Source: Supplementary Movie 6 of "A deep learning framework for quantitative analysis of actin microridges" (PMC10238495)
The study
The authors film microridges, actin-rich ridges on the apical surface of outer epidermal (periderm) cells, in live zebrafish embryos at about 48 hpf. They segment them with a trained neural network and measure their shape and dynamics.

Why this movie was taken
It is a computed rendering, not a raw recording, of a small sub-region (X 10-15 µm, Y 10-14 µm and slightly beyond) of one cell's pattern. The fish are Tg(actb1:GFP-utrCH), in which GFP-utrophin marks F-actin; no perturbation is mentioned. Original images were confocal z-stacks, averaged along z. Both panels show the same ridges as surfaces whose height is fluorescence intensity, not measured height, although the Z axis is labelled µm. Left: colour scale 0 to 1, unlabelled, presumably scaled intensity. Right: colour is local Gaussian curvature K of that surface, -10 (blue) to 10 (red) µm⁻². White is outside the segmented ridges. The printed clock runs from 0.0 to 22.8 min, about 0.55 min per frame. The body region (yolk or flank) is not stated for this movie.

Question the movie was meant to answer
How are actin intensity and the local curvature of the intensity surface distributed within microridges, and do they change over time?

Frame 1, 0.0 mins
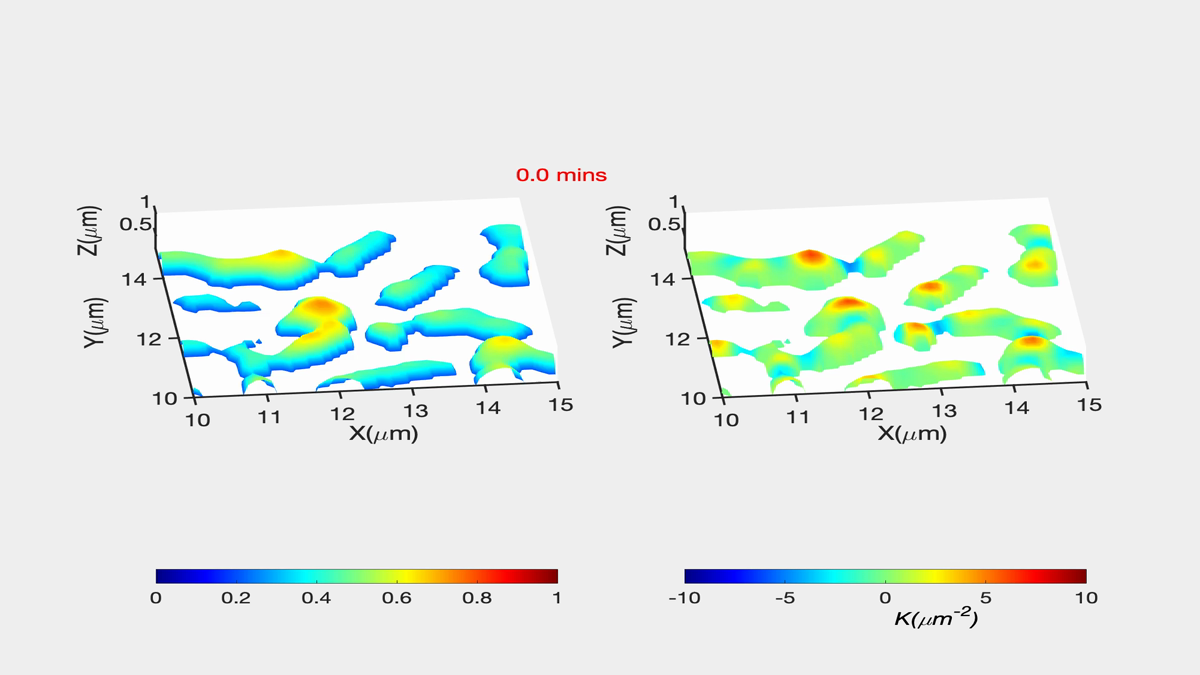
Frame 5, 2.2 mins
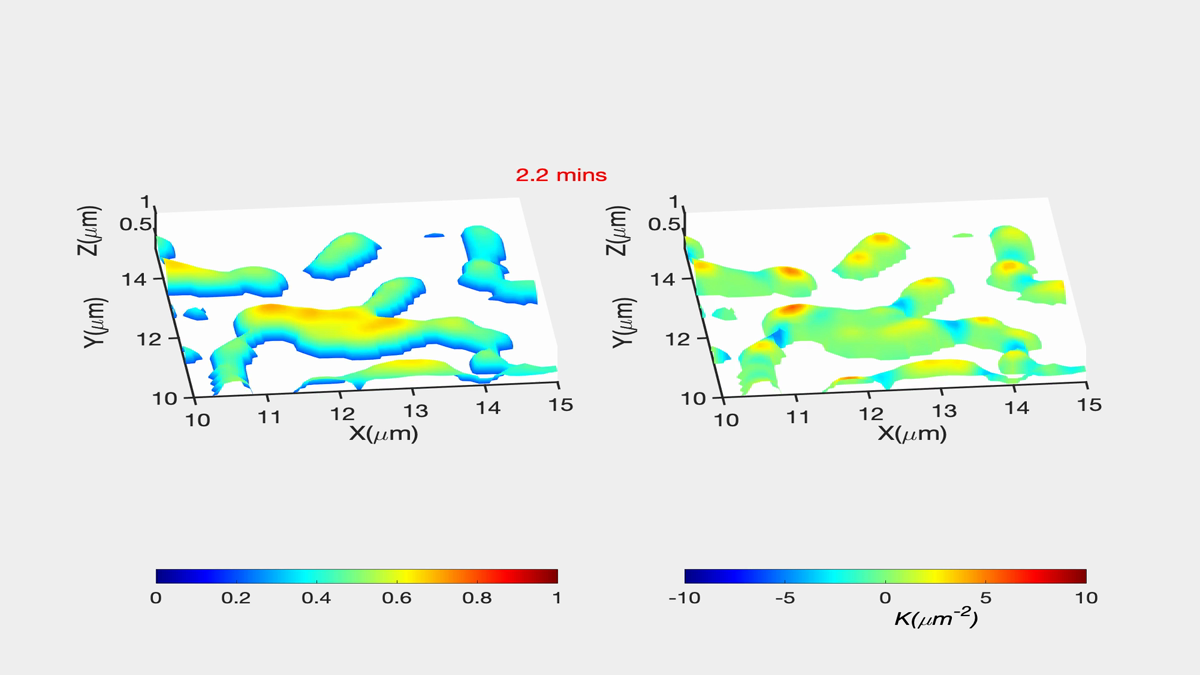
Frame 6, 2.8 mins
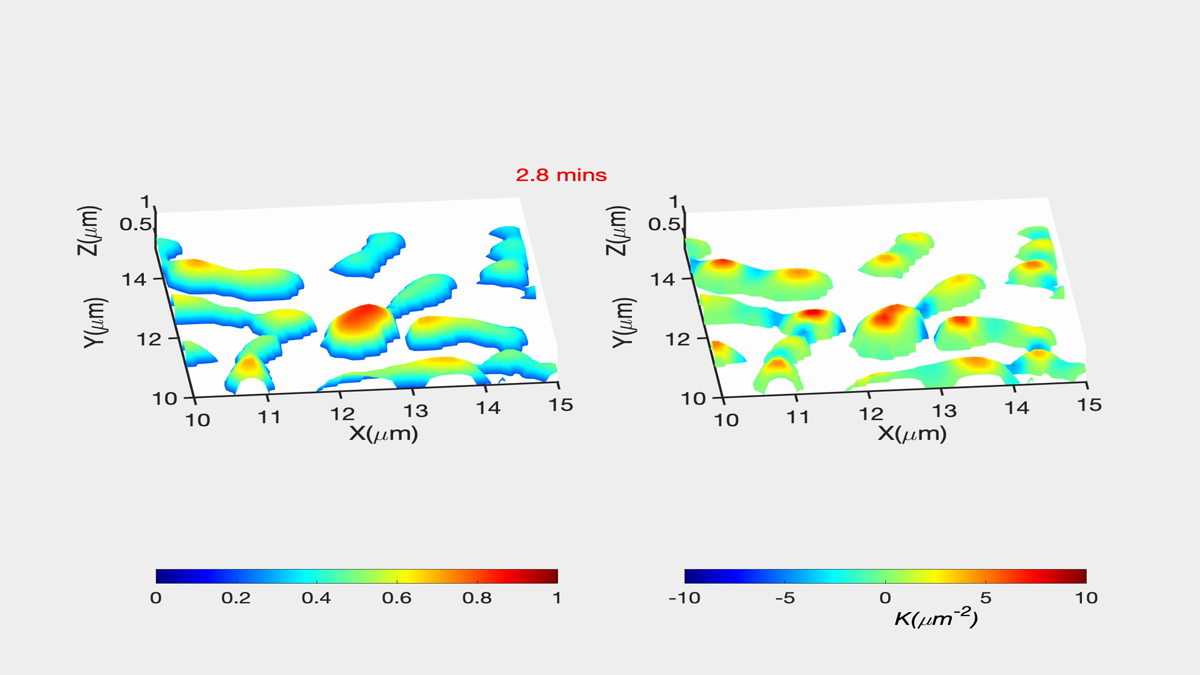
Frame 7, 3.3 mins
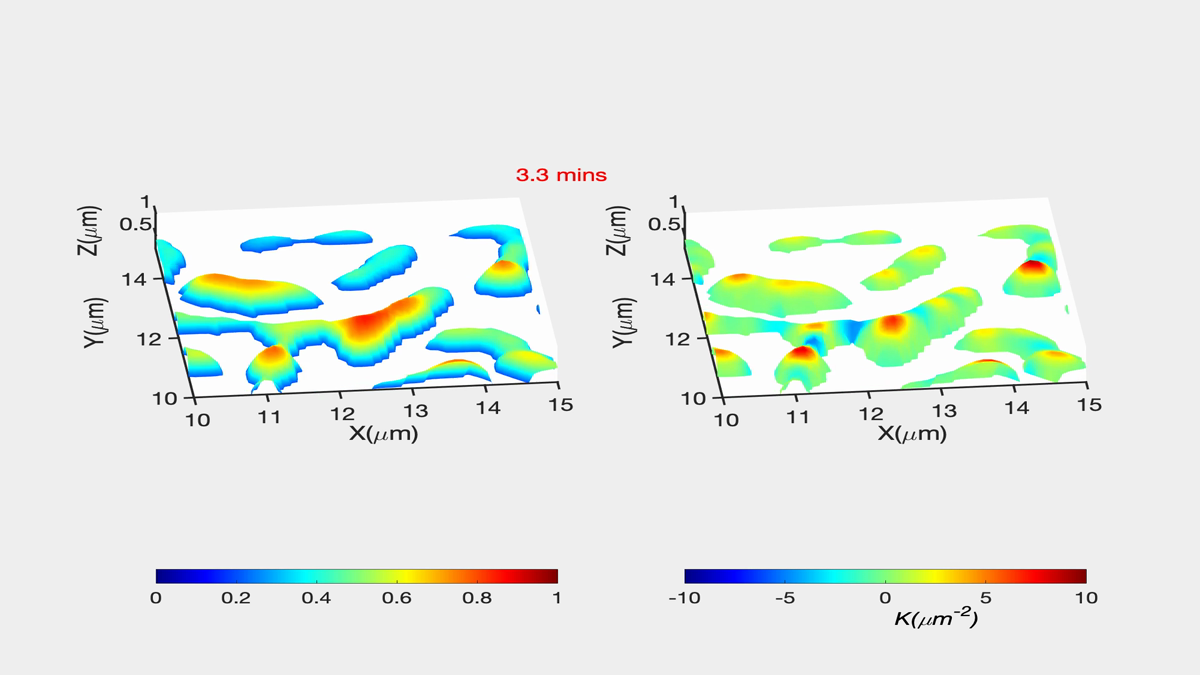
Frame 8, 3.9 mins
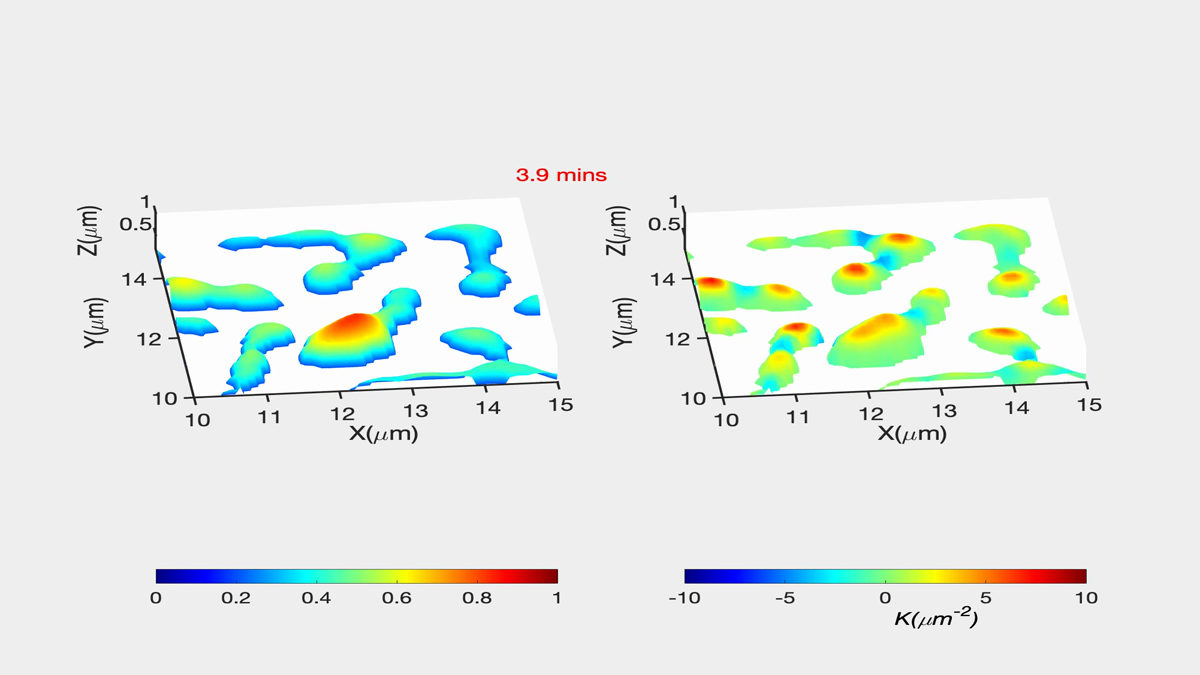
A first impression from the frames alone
Text-sorted file order fits exactly, so no image need be missing between clock 22.8 and 0.0. Seen: the layouts at 5.6, 11.7, 17.8 and 20.6 do not continue from the frames printed before them, and 22.8 resembles 0.0. Inference: files numbered 2-43 and sorted as text would run 10-19, 2, 20-29, 3, 30-39, 4, 40-43, 5-9. That places strays at exactly positions 11, 22, 33 and 38 and gives exactly 42 frames. Frames 42 and 1 would then be files 9 and 10, only half a minute apart. This corrects my summary, which placed a missing image between them: the absent file would be the first of the series. It matters because any lifetime, autocorrelation or fusion rate computed in the printed order would contain false jumps.

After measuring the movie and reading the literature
Movie frames are text-sorted; one image is missing
In both zebrafish skin cells whose order could be tested, the movie frames play in text-sorted rather than true time order, and contrary to the first reader one image does belong between the last and first frames of this movie, because a sister movie of the same cell contains it.

Microridges slide, merge and break within minutes, so any rate taken from a movie depends on true frame order. The deciding check, raw names and timestamps, could not be run. The order was measured in two cells; its cause is inferred.

Movie 6 is a window on the cell of Movie 1: 42 of 42 frames match the same-numbered frame best. In Movie 1, with 43 frames, 35 of 42 neighbouring steps correlate at 0.60-0.86; the seven around frames 11, 22, 33 and 37-38 fall to 0.30-0.43. The strays resemble one another at 0.77-0.79. Moving them to the front, followed by 39-43 and the rest, leaves no broken step. A free search agrees except within 39-41.

The first reader was right that files were sorted as text, but not in the title's claim. Files 1-43 with an underscore after the number sort as 10-19, 1, 20-29, 2, 30-39, 3, 40-43, 4-9, which leaves no break; the reader's numbering from 2, extended to 43 files, leaves one. Movie 1 frame 43, absent from Movie 6, fits between frames 42 and 1 (0.77 and 0.84). In the whole cell 42 to 1 is 0.70, the 2nd percentile of one-step pairs but ordinary for two steps, although the margin over other placements is small and Movie 6 alone does not show the gap. So one image is missing there, and the first image is present as frame 11. File names in supplementary figure text fit (underscore inferred).

The flank cell of Movie 2 fits the same rule, first of 24, p 0.004-0.006. This is weaker: one step stays at 0.467 and a free search prefers another order for frames 6-13. Movie 5, used to show moving actin clusters, has stray frame 22 as its fourth frame; it is the same yolk cell, not a new one.

Movies 1 and 2 are stated inputs to the flow analysis, and the paper reports periodic strain fluctuations. Strays recur every 11 frames, 6.1 min. In Supplementary Fig 4 deep minima lie near 11.7, 17.8 and 23.9 min, positions 22, 33 and 44; other lows do not, and none is deep at 5.6 (by eye). Emulated three-frame flow on one cell reproduces 17.8 as its lowest point, 11.7 on segmented but not raw images, and not 5.6. Two-frame flow gives peaks there instead. Whether the published oscillation is affected is therefore untested. Mean strain, curvature statistics and the yolk-flank comparison were not re-tested.

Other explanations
1. Reader's version (files 2-43, no gap, file 1 absent). FOR: identical relative order of the 42 frames; in Movie 6 alone 42 and 1 look like close neighbours (0.70). AGAINST: Movie 1 frame 43 fits in the gap, 42-1 in the whole cell is like a two-step pair, and its rule breaks a step at 43 files. About 0.06.
2. Real sudden rearrangement or focus jumps. FOR: ridges move fast. AGAINST: single frames revert, strays match each other (0.77-0.79), re-sorting removes every break. <0.01.
3. Drift or stage jumps. AGAINST: breaks remain after a shift search. <0.01.
4. Video encoding shuffle. AGAINST: separately rendered Movies 1, 5 and 6 share the order. <0.01.

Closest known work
PMC10238495 (source, opened in passages): same cells, printed clock taken as time; no mention of the sort in what I read. PMC4309568 (opened in passages): nearest independent paper; microridges bend, merge and break in vivo over minutes, which is the same biology with no frame-order issue in the passages read. PMC4895443, PMC6704121, PMC7535935: titles and openings only. No correction to the source was found and no microscopy paper on text-sorted frames (one search). Text sorting of numbered files is a familiar pitfall (established knowledge). What is left as new is only its presence in these movies and its possible reach into the strain plot.

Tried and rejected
Similarity within Movie 6 alone cannot separate one-step from two-step gaps. First Movie 6 to Movie 1 rectification failed (0 of 42 matches) because panel bounds included the colour bar; fixed in a check. Shift-only matching of Movie 2 was weak because the crop rotates and scales. Movie 5 template matching: 7 of 8 frames match Movie 1 frames 20-26 in order, but frames 2 to 8 only at 0.62-0.76, and frame 1 matched frame 15 (0.59) instead of the expected 19; its clock also runs one frame ahead of Movie 1 (frame 22 is 12.2 there, 11.7 in Movie 1). Supplementary Fig 4 was not digitised and its traces cannot be assigned to cells. My flow code is an emulation.

